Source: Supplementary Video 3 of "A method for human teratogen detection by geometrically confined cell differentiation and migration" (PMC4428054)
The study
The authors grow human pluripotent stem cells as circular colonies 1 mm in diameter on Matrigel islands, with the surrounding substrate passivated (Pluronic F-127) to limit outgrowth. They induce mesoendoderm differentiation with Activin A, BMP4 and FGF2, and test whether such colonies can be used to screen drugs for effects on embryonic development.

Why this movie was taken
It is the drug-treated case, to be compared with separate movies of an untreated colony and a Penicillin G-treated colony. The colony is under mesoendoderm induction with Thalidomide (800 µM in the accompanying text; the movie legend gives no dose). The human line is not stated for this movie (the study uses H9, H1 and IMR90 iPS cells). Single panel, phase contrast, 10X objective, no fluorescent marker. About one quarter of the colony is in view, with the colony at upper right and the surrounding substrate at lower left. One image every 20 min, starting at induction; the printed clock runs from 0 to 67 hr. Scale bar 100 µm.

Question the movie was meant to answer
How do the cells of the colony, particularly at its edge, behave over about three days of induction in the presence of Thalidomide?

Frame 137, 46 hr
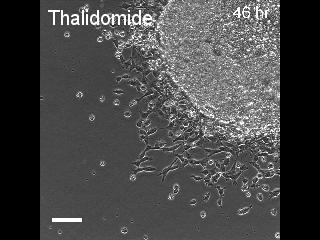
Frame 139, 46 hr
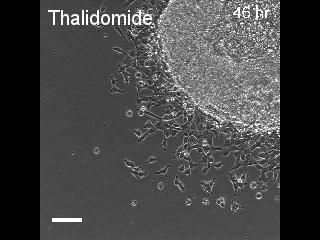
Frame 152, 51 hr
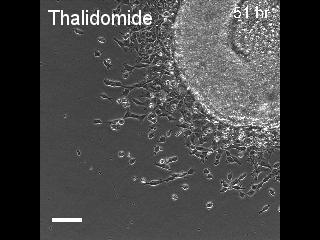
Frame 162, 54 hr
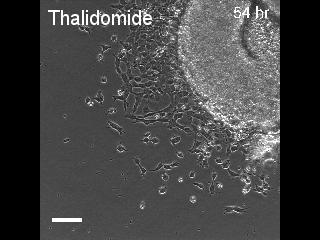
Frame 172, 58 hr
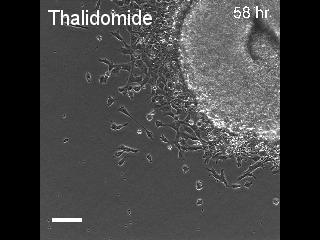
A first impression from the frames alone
The furrow starts as a small pit, lengthens into a C, encloses the coarse centre and then collapses, like an iris closing. Seen: a small dark mark appears near 46 hr. It lengthens into an arc by 48-49 hr and hooks around the coarse centre by 51-54 hr. A second dark limb joins it by 57-58 hr, and by 59-60 hr the limbs merge into a broad dark wedge with little of the centre left in view. From 61 hr a single oblique dark band remains and shifts farther inward. The outer core edge barely moves after 54 hr, yet the smooth band widens, so the band gains area at the centre's expense. Inference: a border-derived layer closes over or under the centre, or the centre rounds up and sinks or rises. Simple shrinkage of the core does not explain band widening beside a nearly fixed edge. The earlier notes report similar furrows in the induced controls, so this is probably a feature of induction rather than of the drug.

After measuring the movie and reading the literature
Ring of tissue nearly closes over colony's middle
In one thalidomide-treated disc of human stem cells, the inner edge of a raised ring of tissue moves inward and nearly hides the colony's middle between about 45 and 60 hours, which looks like a strong case of an inward fold already described in this kind of culture.

What cannot be shown comes first. This is one colony in one focal plane, with no label and no height. Whether the ring slides over the centre was never seen, and what thalidomide does to it cannot be judged from one movie per condition.

When these discs are pushed toward mesoendoderm, rim cells crawl out and the core draws in. Inside the thalidomide core a dark furrow then starts as a faint mark near 45 hr, becomes a hook by 51-54 hr, and its limbs merge at 57-60 hr. On both rays measured it travels about 100 µm between 46 and 60 hr, then stops. The band first narrows, then widens after about 50 hr, beside an edge that is steady on one ray and noisy, with some inward motion, on the other. The second limb appears earlier than the first reader wrote. The frame border hides whether the centre shuts.

Does the centre simply shrink? In the best block, frames 138-148, tissue 13 px ahead reads 0.06-0.27 px/frame in 9 of 9 estimates while the furrow moves about 0.8. Planting uniform compression at that speed in the same frames gives 0.36-0.59 in 9 of 9, so uniform shrinkage is disfavoured there. The estimates come from overlapping rays, and windows farther ahead cannot tell. In the controls the lag is weaker: 38 of 51 estimates below half the furrow speed with Penicillin G, only 4 of 9 untreated. It is therefore claimed for the thalidomide colony alone. A lip sliding over the centre and a front adding centre cells to the ring both remain; flow behind the lip was too noisy to choose.

Inward-moving furrows occur in 3 of 3 induced movies and 0 of 1 uninduced; near-closure in 1 of 3. So the furrow goes with induction.

The source paper already gives much of this: a ridge with a furrow, compared with an invagination, a z-stack of a tall ring, and small or nearly shut centres in 4 of 4 pictured thalidomide colonies. Its boxplots show the T pattern nearer the centre at 3 of 3 doses, but with T area lower, not higher, which speaks against a simple excess of folded T tissue. The nearest other paper, PMC7927627, describes peripheral epithelium folding toward the colony centre in a related protocol.

What is left is modest: a live course of the inner lip, which keeps moving as the outer edge slows. Live height maps with labelled border cells would decide the mechanism.

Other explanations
1. Thickening or recruitment front: centre cells join the band in place, without overlap. About 22%. For: it also predicts a slow centre; band-side flow cannot exclude it. Against: a sharp, deepening lip and the published fold sections.

2. Centre contracts or rounds up. About 8%. Against: the planted-compression test in one block. For: in the untreated control tissue ahead reaches half furrow speed or more in 5 of 9 estimates, and in Penicillin G in 13 of 51; compression confined to the last few px before the furrow was not tested.

3. Whole-core shrinkage. About 2% as sole cause after 50 hr; it does contribute before 50 hr, and ray A still shows some inward edge motion later.

4. Focus, drift, exposure or codec artefact. About 3%: no jump, drift about 1 px, absent without induction. Phase contrast does make the late wedge look wider and darker, so its area is not a depth.

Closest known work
Nearest: PMC7927627 (Sahni 2021, shares author Toh; passages read). Same: micropatterned hPSC discs given a brief mesoendoderm pulse fold peripheral epithelium toward the colony centre by 56 h, folding more in smaller colonies; inner-ring position is a drug readout. Differs: neural induction after the pulse; fixed time points in the passages read; drugs there do not include thalidomide in those passages.
PMC4428054 (source, opened): ridge, furrow, end state under thalidomide.
PMC5561212 (opened, passages): annular pattern by inward migration, changed by teratogens; no furrow dynamics found.
PMC10064534 (opened, passages): multilayers at the edge of ring-confined iPSC colonies, outward migration; no closing ring found.
Other hits were seen as titles and openings only.
Left as new: the live course of the inner lip, its near-closure in one thalidomide colony, and its advance after the outer edge slows.

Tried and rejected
- Flow on the band side: correlation mostly 0.1-0.2, values from about -0.6 to above 2 px/frame; cannot separate sliding from recruitment.
- A lag of the centre as a general rule: rejected as a general claim; only 4 of 9 in the untreated movie, 38 of 51 in Penicillin G.
- Windows 18 px or farther ahead as a compression test: not discriminating.
- Planted 0.3 px shifts read 0.19-0.23, so slow motion is underestimated; that first check used band texture, so it was redone on centre texture.
- Near-vertical centre streaks: only coarse brightness, and they slope inward before about frame 140; not used as cell tracks.
- Inward shift after 61 hr: not found. Frame or exposure jump at the merger: not found.
- Dark area as depth: rejected; background already gives 75-157 px.
- Thalidomide as cause of earlier onset or closure in the movies: not testable with one movie per condition; the two controls also differ (about 52 against 64 hr).
- Excess T-positive tissue as cause: S8 area goes down.

